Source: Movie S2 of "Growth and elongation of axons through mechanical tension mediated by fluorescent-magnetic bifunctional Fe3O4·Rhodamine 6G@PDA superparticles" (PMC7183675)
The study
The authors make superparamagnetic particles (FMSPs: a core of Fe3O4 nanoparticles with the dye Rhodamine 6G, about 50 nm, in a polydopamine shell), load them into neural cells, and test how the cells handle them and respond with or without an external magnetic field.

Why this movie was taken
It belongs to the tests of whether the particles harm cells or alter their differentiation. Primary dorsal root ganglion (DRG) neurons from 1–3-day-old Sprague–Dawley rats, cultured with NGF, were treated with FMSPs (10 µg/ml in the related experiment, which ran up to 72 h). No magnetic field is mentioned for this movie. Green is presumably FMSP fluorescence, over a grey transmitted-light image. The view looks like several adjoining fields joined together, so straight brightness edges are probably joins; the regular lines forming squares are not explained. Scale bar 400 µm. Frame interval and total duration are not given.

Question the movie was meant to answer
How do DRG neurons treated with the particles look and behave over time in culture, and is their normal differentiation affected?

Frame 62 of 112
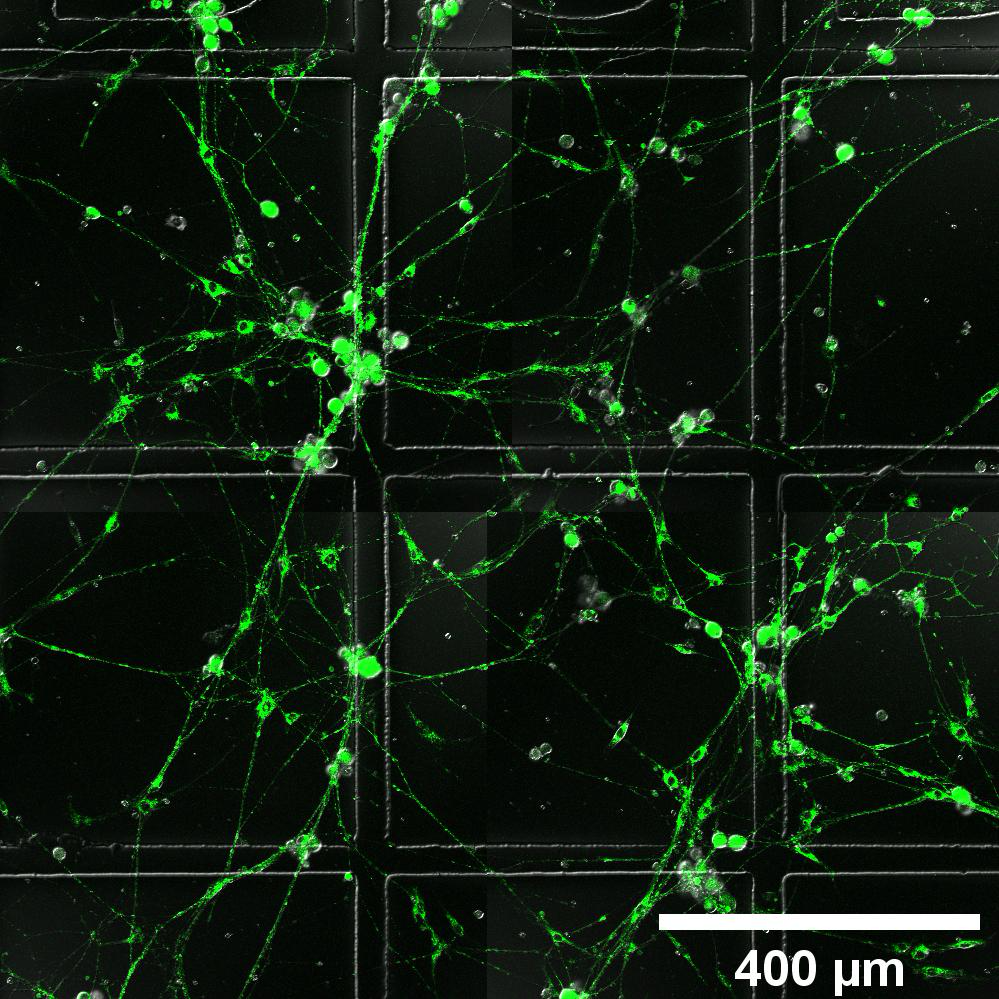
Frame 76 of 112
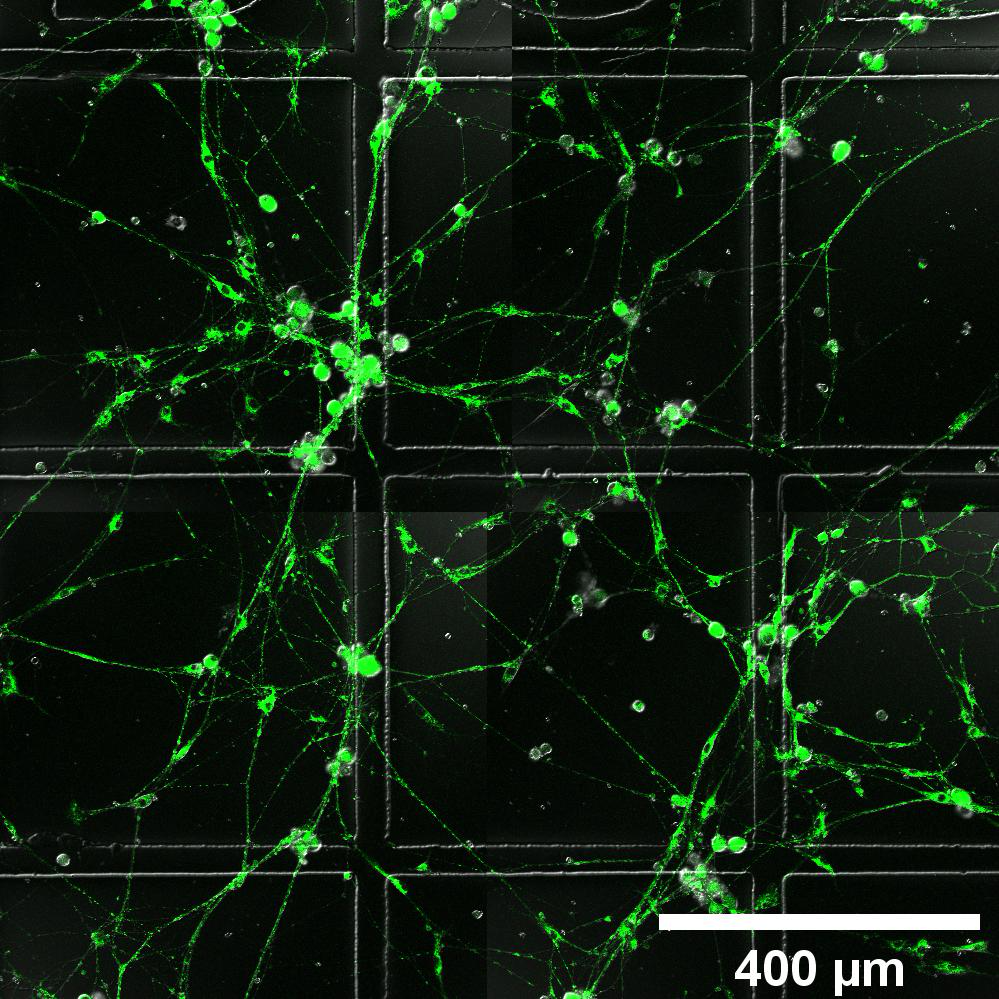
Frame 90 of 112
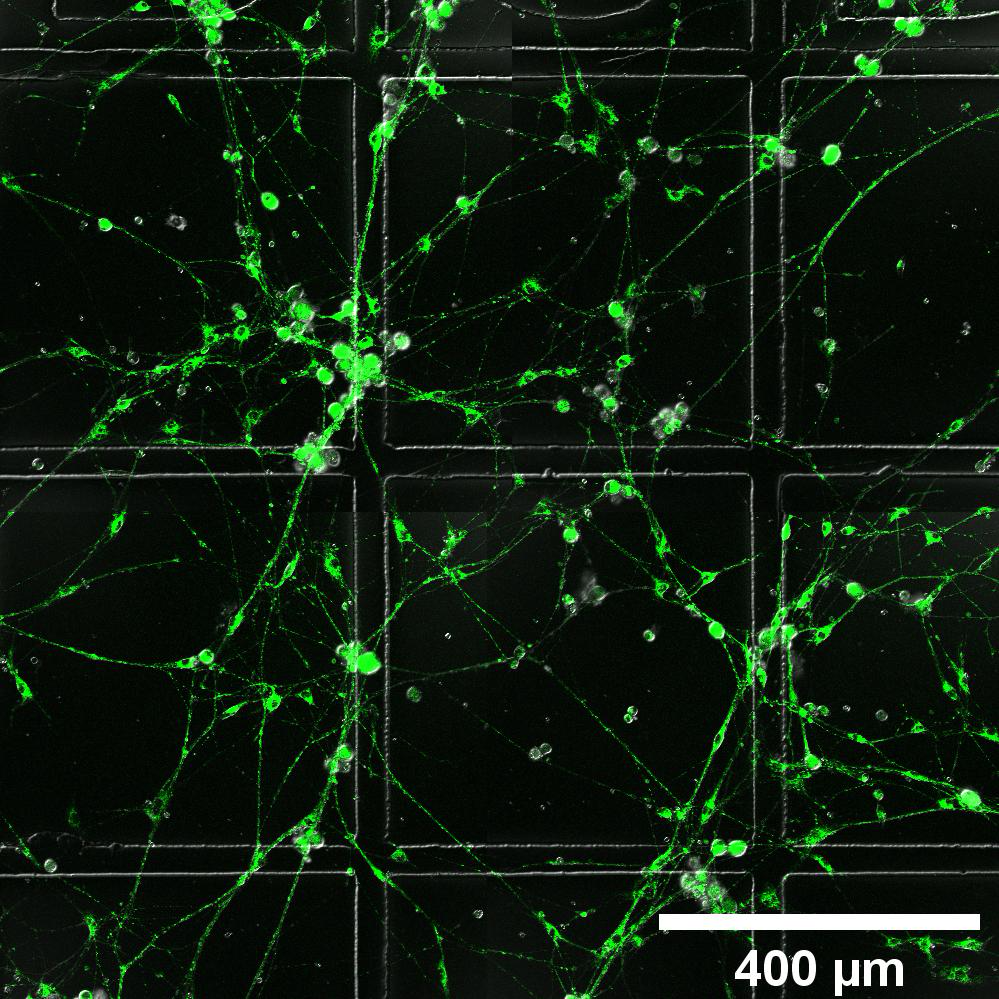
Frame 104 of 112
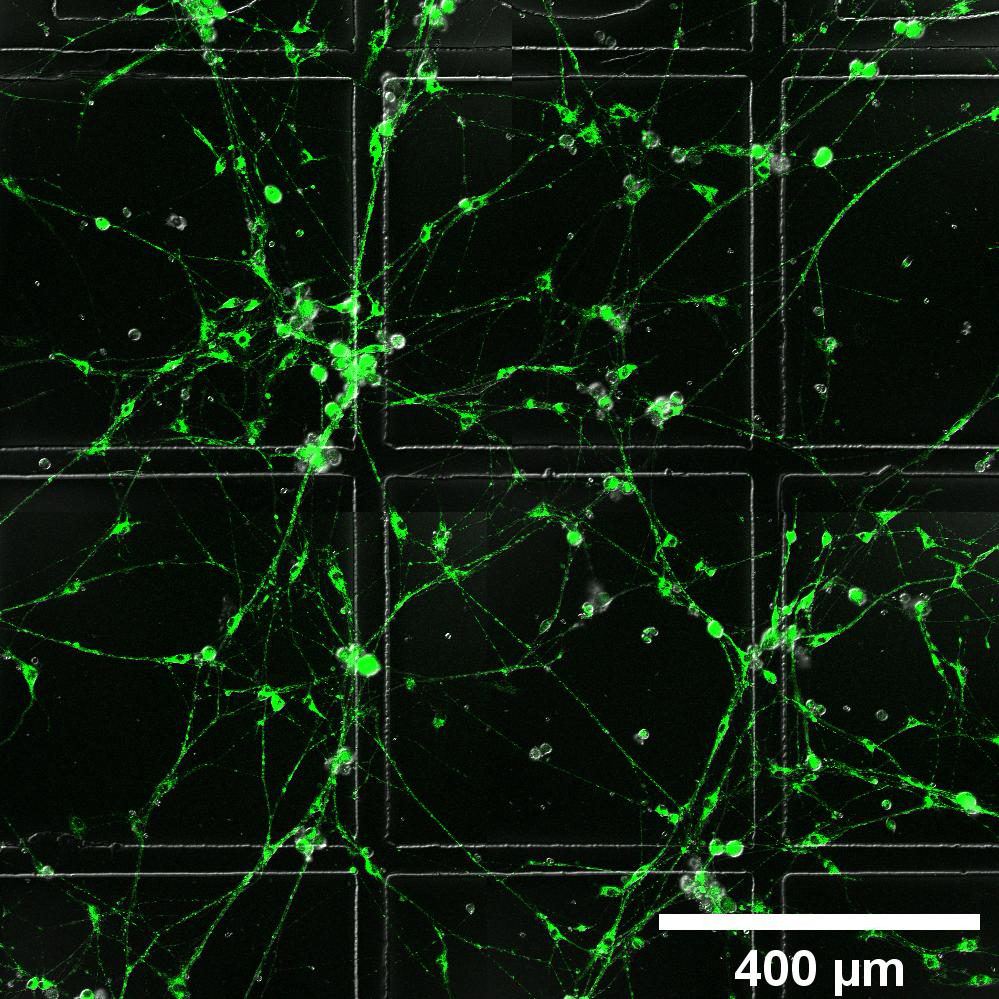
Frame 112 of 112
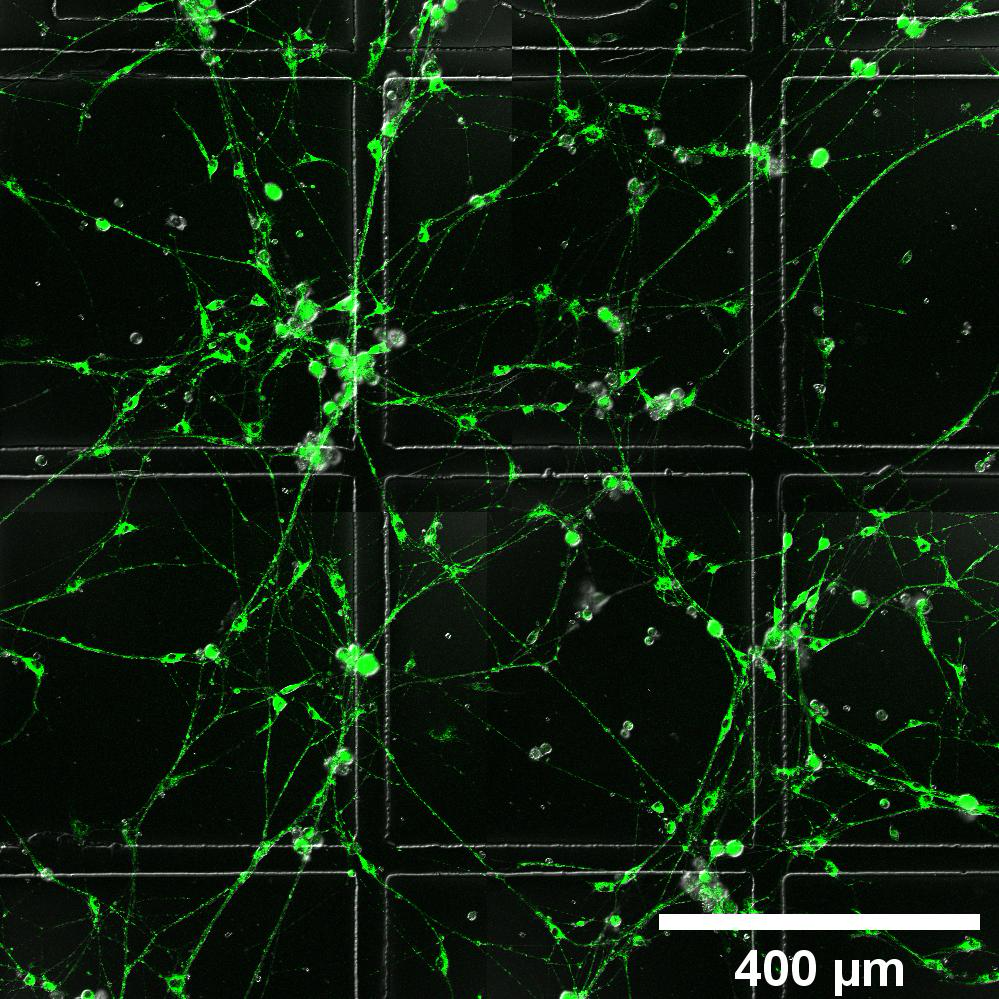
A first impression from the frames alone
A bowed fascicle straightens as the cell spread on it rounds. Seen in frames, as recorded in the notes: the fascicle straightens by about 30 µm in the same frame as an elongated cell on it balls up, and two bodies follow. Established knowledge: mitotic rounding usually reduces adhesion and traction. Inference: single support cells may deform axon bundles and release the load at each division, giving axons repeated mechanical steps. It is one event, so chance release of a distant attachment is still possible.

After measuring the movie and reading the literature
Nerve fibres often shift when support cells round
In one movie, nerve fibres near support cells usually shifted in the frame when the cell rounded up (largest shift of the series in 11 of 14 roundings), but the bowed bundle first noticed began to straighten about five frames before its cell rounded, and straightening itself was measured at only this one site.

Two tests the claim needs were not met. Straightening began before the cell rounded, which was the first reader's own refutation criterion, and the change of curvature could be measured at only 1 of 14 roundings. Force, its direction and cell identity were not measured.

The event itself exists. A spindle-shaped cell on a bowed axon bundle is round at frame 85 and two bodies by 89-90, with no image drift. But the bundle is still until frame 78, creeps from 79, moves fastest between 84 and 85 (5 µm) and settles by about 91, in total about 25 µm. About a third of the movement precedes visible rounding. A second cell 176 µm away rounds at frame 84 and may contribute. No side strand snaps.

A narrower, more general statement does better. I picked 14 roundings by body shape from an automatic list, unblinded and not a full census. Strands near the cell moved a median 2.1 px in the rounding frame against about 0.8 px at other times; the rounding frame was the largest in 11 of 14, and 13 of 14 passed the 95th percentile of random sites. Vanishing cell arms can imitate motion, so I made a control in which they fade and nothing moves. Real motion exceeded it in 11 of 14 nearby and 10 of 14 at 50-90 µm. Frames 32, 37 and 94 failed both comparisons and frame 43 failed the far one. A patch-matching version was weak and ranked the named event only fifth of 15. By eye, strands shift, splay or pivot as well as straighten.

The best reading is that spread support cells, glia or fibroblasts by shape, hold axon strands under load and that rounding changes the load. Loss of adhesion at mitotic entry is established; that it is the cause here is inference, and an active pull is not excluded. The bow partly returned after division (0.2 px at f91, 3.8 px at f110), seen once.

The source passages, Fig. 3 and the Additional file 1 text use or describe this culture only for outgrowth and networks. Three other movies, sampled, show no such division, so everything rests on one treated culture without a control. The nearest work opened is a review of mitotic rounding, including pulling on epithelial neighbours; tension-balanced axon networks are also known. What is left as new is the axon-strand setting; a limited search found no report of it. The deciding experiment is signed curvature and traction around many marker-identified divisions in untreated cultures.

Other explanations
1. Gradual remodelling or migration of the cell along the fascicle, with mitosis incidental: fits the onset at f79 and the first third; does not predict the peak at f85 or the 11 of 14 time-locking. About 25% as main cause of the named event. 
2. The neighbour rounding at f84: the fascicle moved 2.4 px in 83-84 after 0.5-1.2 px steps; cannot be separated. About 30% as a contributor. 
3. Release of a side or distant tether: the oblique strand stays in place as the fascicle leaves it, no visible break; the cell on that strand left about f64-68 without releasing the bow. About 10%. 
4. Active pull by the rounding cell instead of release: not excluded, not tested. 
5. Measurement artefact: vanishing cell arms mimic motion and explain part of the near signal, all of it at f32 and f37; not the far signal in 10 of 14. About 12% for the population effect. 
6. Effect of the particles: untested, no untreated movie of this kind.

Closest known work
Nearest opened: PMC7423972 (passages; review of mitotic rounding): adhesions are dismantled at mitotic entry, and it cites traction microscopy (Uroz 2018, not opened) in which rounding epithelial cells exert forces on neighbours and substrate. Same: rounding moves its surroundings. Left as new: axon strands beside rounding support cells shift in the rounding frame. 
PMC5478281 (passages; axon tension and zippering): axon networks are tension-balanced; the passages name no dividing cell as load. 
PMC3241675 (passages; Schwann cells on sympathetic axons): proliferation and migration; no axon displacement at division in those passages. 
Abstract openings only: PMC7887597 (dividing cells push on collagen), PMC7614879 (rounding and respreading), PMC3267745 (glia-axon time-lapse).

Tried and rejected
Stage drift or splice (none at f80-90). Snap of the oblique strand (it does not move). First optical-flow pass was insufficient because vanishing arms mimic motion; repeated with a residual filter, random sites and a fade-only control. Patch matching gave weak support and ranked the named event only 5 of 15; reported, not relied on either way. Tracks at y=115-125 after f84 jump to other strands and were discarded. Single-line kymographs: steps visible at f24 and f72, unreadable at several others, so signed curvature could not be counted.

